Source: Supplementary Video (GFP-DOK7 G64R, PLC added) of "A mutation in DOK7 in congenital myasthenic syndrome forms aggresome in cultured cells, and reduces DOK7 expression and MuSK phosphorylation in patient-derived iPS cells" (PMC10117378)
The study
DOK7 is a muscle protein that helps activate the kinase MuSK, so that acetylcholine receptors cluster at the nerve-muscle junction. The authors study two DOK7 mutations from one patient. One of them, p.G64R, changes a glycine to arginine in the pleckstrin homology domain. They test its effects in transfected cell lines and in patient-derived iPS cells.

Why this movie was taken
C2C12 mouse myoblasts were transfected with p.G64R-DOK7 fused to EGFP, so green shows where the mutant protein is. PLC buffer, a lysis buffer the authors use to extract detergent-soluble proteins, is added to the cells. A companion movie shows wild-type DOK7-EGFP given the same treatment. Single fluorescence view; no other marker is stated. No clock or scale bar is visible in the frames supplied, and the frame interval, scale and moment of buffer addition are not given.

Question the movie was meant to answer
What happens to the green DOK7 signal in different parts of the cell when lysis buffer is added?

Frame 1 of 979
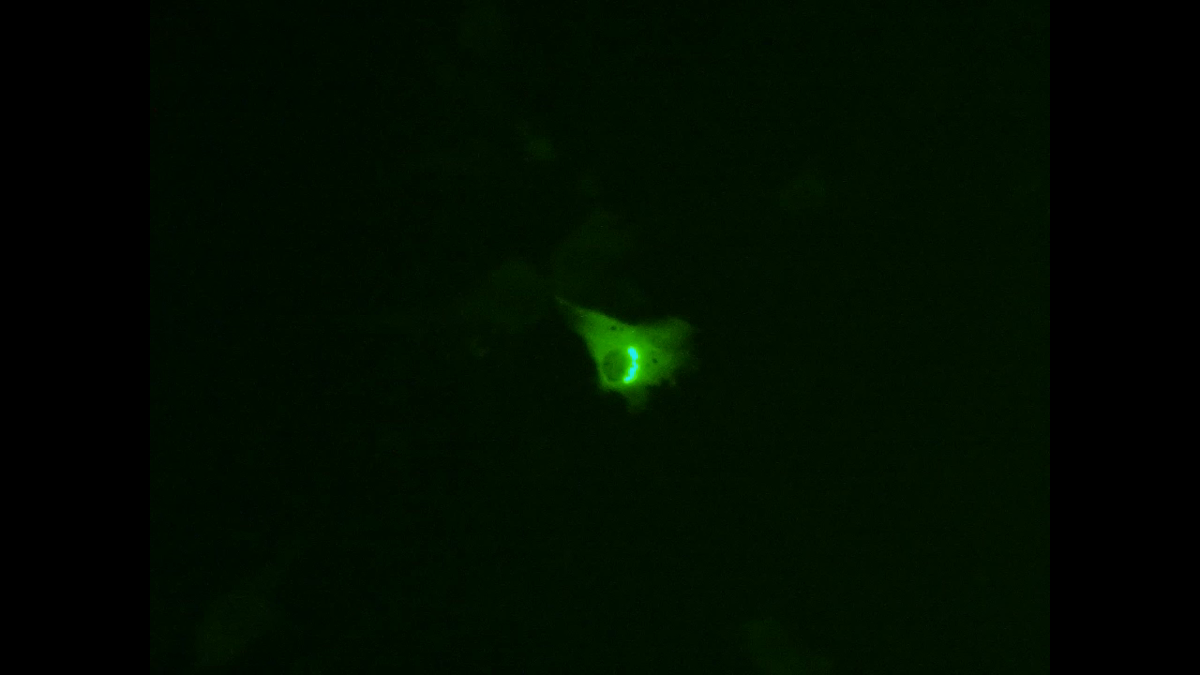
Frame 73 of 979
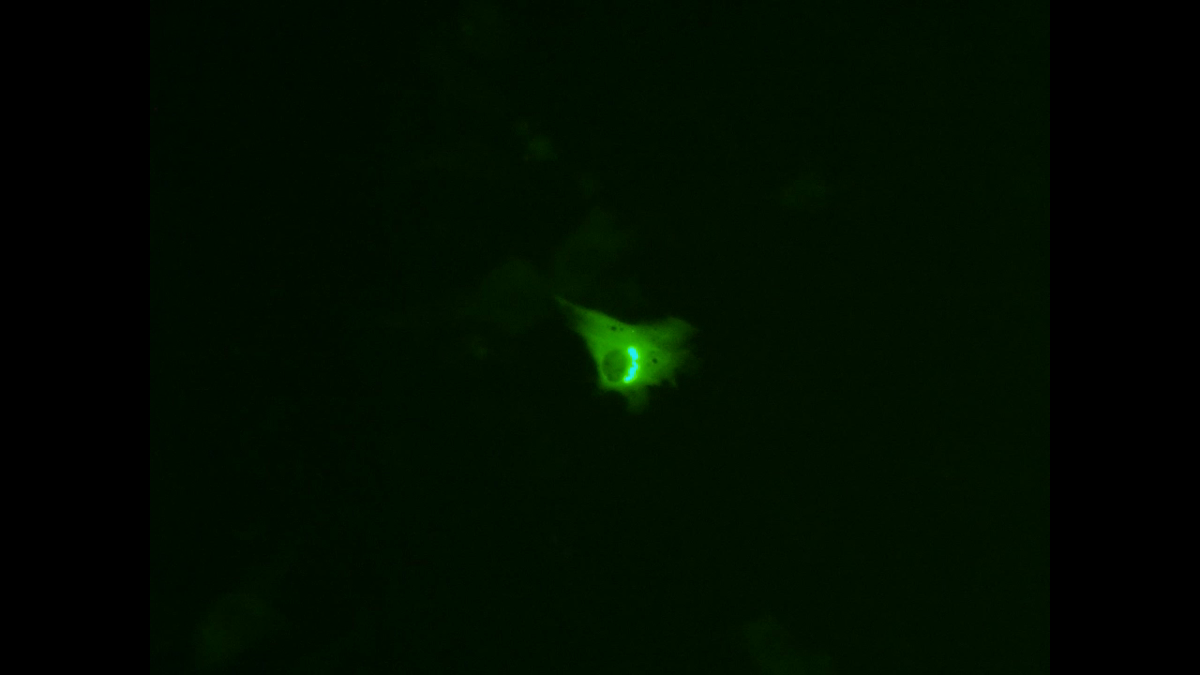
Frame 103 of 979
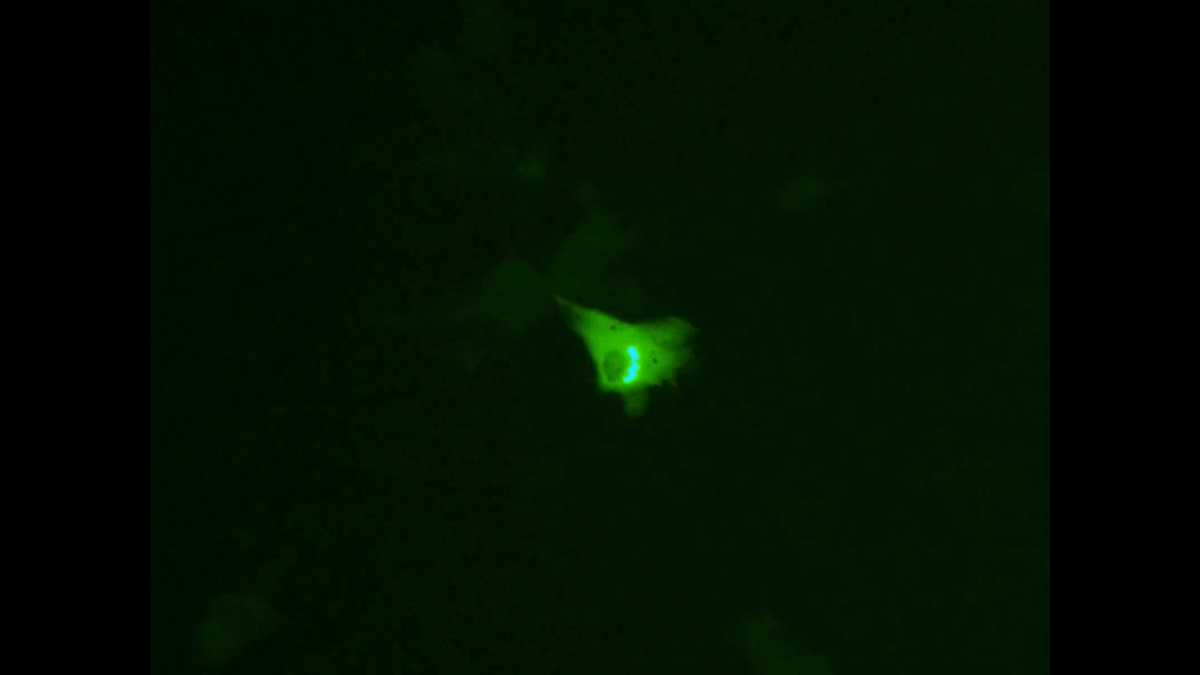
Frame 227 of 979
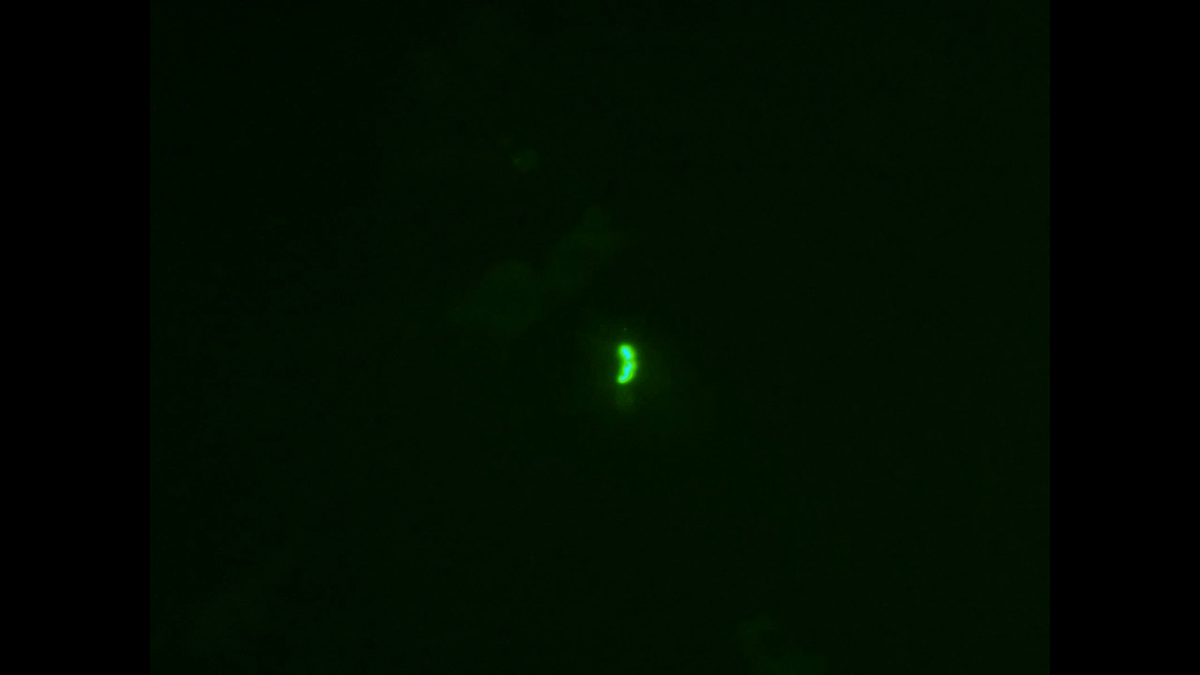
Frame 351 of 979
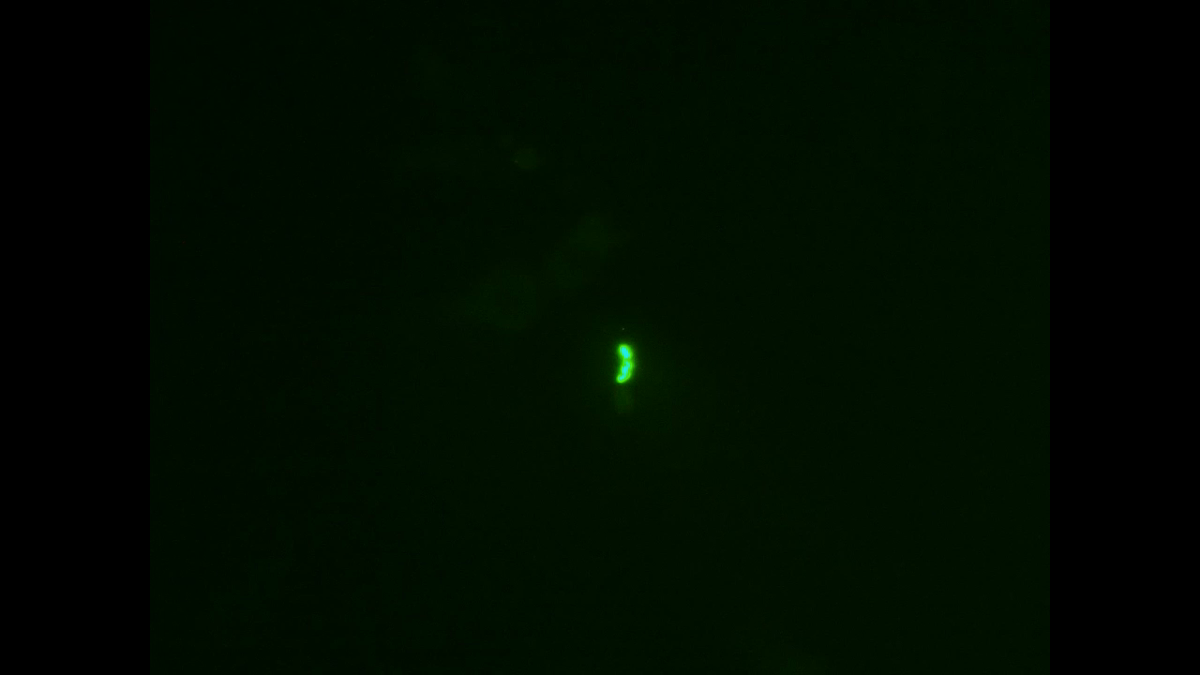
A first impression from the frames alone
One mutant fusion protein splits into a freely extractable pool and a buffer-resistant perinuclear pool in the same cell. Seen: diffuse DOK7-EGFP fills the cell at frame 103, is leaving at 112, has mostly gone by 168, and is almost absent by 224-227, while the crescent keeps its form. Known: soluble protein leaves permeabilised cells, while aggregated or cytoskeleton-bound protein can remain. Inference: both pools met the same buffer, so they probably differ in packing or binding partners, not only in sequence. That leaves open whether G64R acts through a concentration threshold, a kinetic trap or a modification. This is the movie's main answer and so is largely expected; why only part of the protein is trapped is unexplained.

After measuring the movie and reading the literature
Detergent frees spread-out mutant DOK7 but not clump
In the one mutant cell filmed, detergent washed out the DOK7 protein spread through the cell but left a bright clump beside the nucleus, which is what the authors made the film to show and report in their paper.

The observation is real, in the one bright mutant cell filmed (1 of 1). The protein spread through its cytoplasm starts to leave at about frame 109, is halved by frame 127, falls to 12% by 227 and about 4% at the end, while the crescent beside the nucleus persists to the last frame. A faint plume drifts away and the cell retracts, so the decline mixes escape with shape change. Bleaching does not explain it, since the crescent in the same light stays bright.

The crescent's amount is less certain than its presence. Its green is clipped in every sampled frame. Blue, a rough extended scale, falls by a fifth to a third as the cytoplasm empties, then stays flat for 750 frames. Loss of overlying signal could account for this, but a modest real loss is possible. Its length is unchanged; it looks narrower and shifts with the collapsing cell.

In the wild-type movie none of 7 cell windows keeps a focus. A crescent pasted into those last frames would have been detected even at a tenth of its brightness if in focus. Blurred late frames and leftover haze of up to 30% mean that a small, defocused body could be missed. The pair is also unmatched: mutant cytoplasm is about twice as bright, at unknown exposure.

The best explanation is the authors' own: an aggresome of misfolded protein resists a buffer with 1% Triton, and dissolved protein escapes. They state the resistant-aggregate result and cite this video. Blots place G64R in both fractions, mainly the insoluble. Ubiquitin, parkin, p62, HSP70 and nocodazole sensitivity support an aggresome in COS7 cells; for this cell the identity is inferred. Insolubility alone is not proof, because wild type and other mutants without obvious bodies also show insoluble DOK7, and HSP70 was not at the aggregates in iPSC-derived cells.

The first reader's inference that the pools differ in packing or partners nearly restates differential solubility. Threshold, kinetic trap and modification are untested here. The nearest outside result filmed SOD1-G93A-eGFP cells during Triton lysis: soluble protein escaped by 30 seconds and inclusions stayed unchanged for ten minutes. Other aggresome proteins also coexist with a diffuse pool. This is the movie's intended answer, confirmed in one cell, with cautions about saturation and matching. It is not a new finding.

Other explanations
1. Saturation hides substantial crescent loss. For: green clipped throughout; blue sum falls by a fifth to a third. Against: overlay predicts at least that; blue flat for 750 frames after 227. Large loss 7%; modest loss open.
2. Bleaching or defocus removes the cytoplasm. Against: crescent stays bright and sharp, a plume drifts away, onset is abrupt near frame 109. Under 2%.
3. Amount alone: any DOK7-EGFP this bright would make a resistant body. For: mutant cytoplasm is about twice wild-type brightness (109 v 59, exposures unknown), so the movies are not matched. Against: COS7 counts, read by eye, about 5% of wild-type and 38% of G64R cells with aggregates, and soluble G64R is lower, not higher, in C2C12 blots. Sole cause 5%; contribution open.
4. Protein tethered to cytoskeleton, membrane or organelle. For: juxtanuclear site; the Triton-insoluble fraction contains actin. Against: compact body, COS7 aggresome markers, absent from wild type. About 5%.
5. Condensation caused by buffer. Against: crescent present from frame 1 at the same length. Under 1%.

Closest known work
Nearest outside the source: PMC4981889 (opened; passages only). SOD1-G93A-eGFP in N2a cells filmed every 6 s after 0.5% Triton buffer: soluble protein released at 30 s, inclusions unchanged for at least 10 minutes. Same phenomenon and design; different protein and cell.
PMC10117378 (opened): the source; states the resistant-aggregate result and blots both fractions. Left as new after these two: only a frame-by-frame reading of one cell, which adds no new biology.
PMC4504077 (opened): Tks4 R43W in microtubule-dependent, MG132-enhanced, detergent-insoluble aggresomes; no lysis movie in passages read.
PMC1090566 (opened): EB1-deltaN2-GFP perinuclear aggregates against diffuse signal, in both Triton fractions; no in-cell extraction in passages read.
PMC6322900 (opened): polyQ aggresomes deplete the cytosolic pool; no lysis in passages read.
PMC2576168 (opened): CyPrP-EGFP aggresomes form even at very low expression, so a threshold is not universal.

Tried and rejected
Green intensity as a test of crescent stability: clipped. Shape correlation with the final image (0.78-0.86 until frame 227): lower than 'unchanged' would suggest, but overlay and clipping alter it, so neither side can use it. Unaligned core traces seemed to show brightening, an effect of the crescent's shift. Stage drift by phase correlation: unstable; template matching gives unequal shifts. Speck tracking: early positions hit the edge of the search window and are not used. Extraction speed against wild type: not comparable, since wild-type regions reach half-level from frame 147 to 595 and no frame interval is given. Resistant fraction of total: not given, because of clipping and haze.

